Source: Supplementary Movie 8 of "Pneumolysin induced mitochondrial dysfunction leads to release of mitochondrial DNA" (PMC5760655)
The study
The authors expose human alveolar epithelial cells and living human lung tissue to Streptococcus pneumoniae or to its purified pore-forming toxin pneumolysin (PLY), and use live imaging to test whether and how the toxin affects mitochondria.

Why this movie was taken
It is the unstimulated condition, with no PLY, in a set of three movies; the other two show cells given 1.0 or 0.1 µg/ml PLY. The cells are A549, a human lung alveolar epithelial line, loaded with two dyes. Red is Rhod2-AM, which reports mitochondrial calcium (brighter when calcium rises). Green is the CellEvent Caspase-3/7 detection reagent, which reports caspase-3/7 activity. Grey is the transmitted-light (DIC) image. Confocal time-lapse, one merged panel. The printed clock runs from -60 s to 800 s; the meaning of time zero is not stated for this movie, and no toxin is given. Scale bar 25 µm.

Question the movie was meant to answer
What do the mitochondrial calcium signal, the caspase-3/7 signal and the appearance of the cells do over this period without toxin?

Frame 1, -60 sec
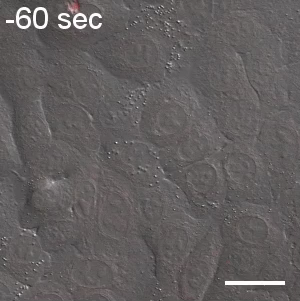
These A549 cells form a near-confluent alveolar epithelial sheet whose survival depends on keeping calcium low inside an intact plasma membrane. Mitochondria take up calcium through the uniporter, driven by their membrane potential; modest uptake supports respiration, whereas overload can open the permeability transition pore and collapse that potential. Rhod-2, a positively charged dye that tends to collect in mitochondria, reports calcium there, and the CellEvent reagent lights up only once caspase-3 or -7 cleaves it, as in apoptosis. Pneumolysin pores would let calcium flood in; this toxin-free series asks what the cells do when left alone.

At the outset the sheet looks healthy and at rest. Cells lie flat and in contact, with smooth nuclear outlines, visible nucleoli and no blebs. Rhod-2 is barely above background, slightly stronger around some nuclei, which fits low resting mitochondrial calcium, though uneven dye loading could also explain the differences. One small, intense Rhod-2 patch at the upper edge is probably a damaged cell or debris. No caspase-3/7 signal is evident. Refractile granules cluster in several cells, probably lipid droplets or lamellar body-like vesicles, and one thicker, rounded cell stands above its neighbours, perhaps loosely attached or nearing division.

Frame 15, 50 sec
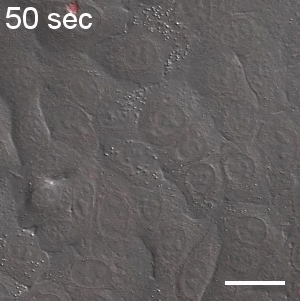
The unstimulated sheet holds its resting state through time zero, with no calcium surge. Rhod-2 stays close to background in nearly every cell, no caspase-3/7 signal appears, and the cells keep their contacts and nuclear outlines without swelling or blebbing, as expected when pumps and an intact plasma membrane keep calcium low. In the companion movies time zero is when PLY goes in; with 1.0 µg/ml, Rhod-2 rings most nuclei by 10 to 30 s, and the first nuclei show CellEvent signal by about 50 s. The dyes can therefore report such a response, and its absence here reflects unpermeabilised cells. No fluid-addition jolt shows at zero here, so this movie may not control for the disturbance of adding liquid.

Weak Rhod-2 haze lies beside one nucleus to the left, and a second patch lies beside the thick, rounded cell. Both are present from the outset and stay nearly constant, so they probably mark mitochondria with more dye or a slightly higher resting calcium rather than a calcium event.

At the lower right edge of the imaged field, a small Rhod-2 patch is just visible by about 40 s. It lies too close to the edge to assign to a cell.

Refractile granules rearrange within their clusters, so the cytoplasm around them is mobile.

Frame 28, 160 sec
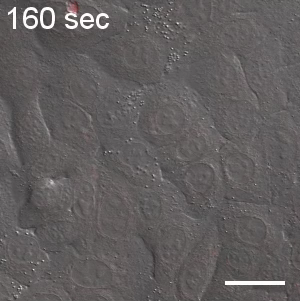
The sheet keeps its calcium balance for another two minutes. Rhod-2 shows no rise across the population, no caspase-3/7 signal appears, and the cells keep their contacts and nuclear outlines without blebbing or swelling. Membrane pumps presumably match the small resting calcium leak, and dye loading and illumination have not visibly stressed the cells so far.

The faint Rhod-2 haze beside one nucleus and the second patch beside the thick, rounded cell persist, neither spreading nor clearly pulsing; a small step down near 130 s falls on a video-compression refresh and need not be calcium. Stable mitochondrial clusters with more dye or a higher resting calcium level remain the likeliest source. The patch at the lower right edge of the field has strengthened since 50 s but reaches no neighbour.

The thick, rounded cell begins to lose relief slightly while its neighbours do not, so it may be settling or spreading rather than rounding up for division. Refractile granules keep changing places within the same regions of their cells, so the cytoplasm remains mobile.

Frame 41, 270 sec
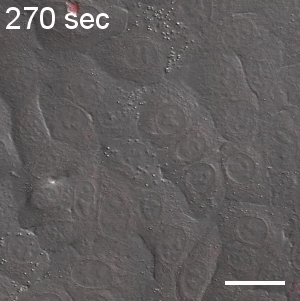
The sheet as a whole keeps its resting calcium balance, while a local Rhod-2 signal at the lower right edge of the field grows. The patch was already present at 160 s; it strengthens from about 230 s and is clearest near 270 s. The field drifts too little, and not in the right direction, to bring it steadily into view, so this could be a slow mitochondrial calcium rise in one cut-off cell, or dye-rich debris moving or coming into focus. No wave reaches neighbouring cells, so any disturbance is local.

The haze beside one nucleus keeps the same weak signal as at 160 s, which favours a stable mitochondrial cluster over a calcium pulse. Caspase-3/7 signal remains absent, and the cells neither bleb nor swell.

Granules near the top of the sheet draw together briefly near 230 s and then ease apart along the same cell margin. In the central cell, a short row of granules becomes a compact triangle. Such rearrangement probably reflects cytoskeletal transport together with random motion.

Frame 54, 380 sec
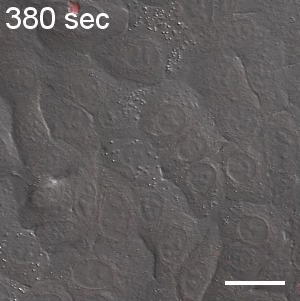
The unstimulated sheet stays at rest through 380 s, more than six minutes past the clock's zero. Rhod-2 shows no rise across the population, caspase-3/7 signal remains absent, and the cells keep their contacts and nuclear outlines without swelling or blebbing. Membrane pumps and mitochondria are presumably still balancing the resting calcium leak.

The patch at the lower right edge of the field declines from its peak near 270 to 300 s but does not disappear, and it never becomes a response of the surrounding cells. A subsiding local rise and bright material moving partly out of view are both possible. The haze beside one nucleus is about as strong as at 270 s, though it now looks more like a few specks than a smear.

The thick, rounded cell has lost some more of its relief, continuing a slow change of shape that its neighbours do not share. In the central cell, the compact granule triangle spreads apart again, whereas the granules along the upper cell margin keep their elongated group. The reversal in the central cell favours short back-and-forth movements over sustained directed transport.

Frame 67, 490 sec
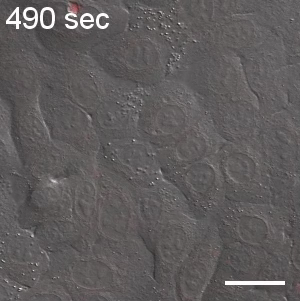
The unstimulated sheet keeps its calcium balance beyond eight minutes on the clock. Rhod-2 stays near background across the population, no caspase-3/7 signal appears, and the cells hold their contacts and nuclear outlines without swelling or blebbing. The patch at the lower right edge of the field stays well below its peak, and the haze beside one nucleus stays weak and level. Neither spreads to neighbours.

The clearest change is in shape. The thick, rounded cell has by now lost about a third of its initial relief, and its border with the cell above gathers into a sharper ridge beside a deepening hollow. Its neighbours do not lose relief, so focus drift alone is an unlikely cause. The cell is probably flattening or shifting against its neighbour as cortical actin and adhesions remodel; contrast here reports surface slope, not height, so the amount is uncertain.

A cell near it carries a small thickening on its border from the start. This dulls around 370 s and is crisp again from about 400 s, so it is probably a persistent membrane fold or contact seen more or less sharply. Granules continue short rearrangements within their clusters.

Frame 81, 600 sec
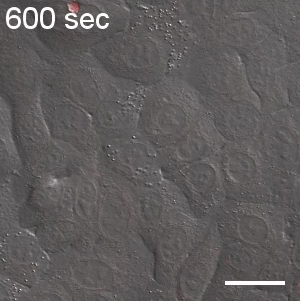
The unstimulated sheet stays in its resting state to 600 s, a full ten minutes past the clock's zero. Rhod-2 remains near background in almost every cell, with faint patches beside a few nuclei and a weakening remnant at the lower right edge of the field, so no mitochondrial calcium rise is building across the population.

No caspase-3/7 signal is evident. In the companion movie at 1.0 µg/ml PLY, most nuclei show CellEvent signal within about two minutes, so the window is long enough to exclude that rapid response here. At 0.1 µg/ml none appears by 800 s, and classical apoptosis can start much later, so slower death is not excluded. Intact contacts and the lack of swelling or blebbing also give no sign of early membrane damage.

The thickening on one cell border stays in place without enlarging or spreading, which fits a small, stable fold and argues against a growing bleb. The thick, rounded cell stays attached, with the ridge and hollow at its upper border still distinct. Granules keep shifting within their cells, most clearly in the lower-left cell, so intracellular movement continues.

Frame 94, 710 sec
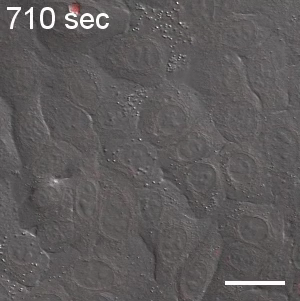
The unstimulated sheet keeps its calcium balance to 710 s. Rhod-2 stays near background, apart from faint patches in a few cells, a remnant at the lower right edge of the field and the bright patch at the upper edge. That upper patch has become somewhat more compact and intense with little change in its total signal, as focus or debris settling could produce. No caspase-3/7 signal appears, and the cells keep their contacts and nuclear outlines without swelling or blebbing.

The thick, rounded cell continues to flatten: its relief is now about half of what it was at the start, and a sharp ridge marks its border with the cell above. The cell keeps its place and contacts, so slow spreading or remodelling of its margin fits better than detachment or death. The small thickening on a nearby cell's border persists and varies only in sharpness.

In the central cell, a few granules line up along the lower margin, while those in a neighbouring cell gather below its nucleus. Cytoplasmic movement thus continues, probably through short motor-driven runs mixed with diffusion.

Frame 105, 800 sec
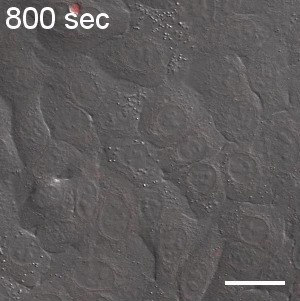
The unstimulated sheet ends the recording much as it began, with mitochondrial calcium low and the cells intact. Rhod-2 stays near background apart from a few faint patches, the compact bright patch at the upper edge and a trace at the lower right edge of the field. The haze beside one nucleus on the left is slightly clearer at 790 to 800 s, but this is too close to the usual flicker to call a calcium rise. No caspase-3/7 signal appears, and no cell swells, blebs or detaches.

The one lasting change is in the thick, rounded cell, whose relief has fallen to less than half its starting value while its neighbours kept theirs, and whose upper border ends in a sharp ridge. It has probably flattened or shifted against its neighbour. A nearby border keeps its small thickening, a persistent fold or contact. Granules left of the central cell's nucleus draw into a tight group of four, so transport or jostling continues.

Over about 14 minutes, then, dye loading and imaging alone provoke no visible calcium overload or caspase activation. The companion movies show that the absence is informative: 1.0 µg/ml PLY raises Rhod-2 in most cells within 30 s and CellEvent signal in most nuclei within about two minutes, whereas 0.1 µg/ml gives a weaker, temporary Rhod-2 rise and no CellEvent signal by 800 s.

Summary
A549 alveolar epithelial cells survive by keeping calcium low: an intact plasma membrane limits entry, pumps and exchangers remove the leak, and mitochondria take up only modest amounts through the uniporter. Overload can open the permeability transition pore and collapse mitochondrial function. Without toxin, this sheet stayed at rest from -60 to 800 s. Rhod-2 remained near background in almost every cell, dimming slightly if anything, and no caspase-3/7 signal appeared. Cells kept their contacts, nuclear outlines and nucleoli, with no swelling, blebbing or detachment.

Changes were small and local. Weak Rhod-2 patches beside a few nuclei were there from the start and never spread. A patch at the lower right edge of the field appeared by about 40 s, was strongest near 270 s, then declined to a remnant. The bright patch at the upper edge, probably damage or debris, was there throughout. One thick, rounded cell slowly lost more than half its relief, probably by flattening. Refractile granules shifted back and forth throughout, showing that the cytoplasm stayed mobile.

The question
Without toxin, mitochondrial calcium shows no rise across the population, caspase-3/7 signal stays undetectable, and the cells keep their form apart from the one that lost relief. The companion movies show that the assay works on this time scale. With 1.0 µg/ml PLY, added at time zero, Rhod-2 rings most nuclei by 30 s and CellEvent signal marks most nuclei within about two minutes. With 0.1 µg/ml, Rhod-2 rises weakly between about 50 and 160 s and falls back, with no CellEvent signal by 800 s. The toxin-free movie therefore excludes responses of the 1.0 µg/ml kind. It answers less well for subtle change: Rhod-2 is so dim here that compression steps and focus drift rival small shifts. It also shows no disturbance at zero, unlike the toxin movies, so it may not control for adding fluid. Later, slower death is not excluded.

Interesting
1. The Rhod-2 patch at the lower right edge of the field grew over about four minutes and then declined, while field drift was too small to explain its growth. It could be a slow calcium rise in one cell or moving dye-rich debris. Confidence is low because the field edge cuts it. A wider field with a ratiometric mitochondrial calcium sensor, with and without uniporter inhibition, would test it.

2. Refractile granules repeatedly gathered and dispersed within the same cell regions, for instance a row in the central cell that became a triangle by 270 s and spread by 380 s. The movement is clear, but its cause and the granules' identity (lipid droplets or lamellar body-like vesicles) are guesses. Faster tracking with lipid-droplet and lamellar-body markers, plus nocodazole, would separate motor-driven runs from diffusion.

3. The thick, rounded cell lost relief steadily while other cells did not, and its upper border sharpened into a ridge from about 500 s. Confidence is good for the change, low for its mechanism, because this contrast reports slope rather than height. Membrane and F-actin reporters in z-stacks would show whether it is spreading.

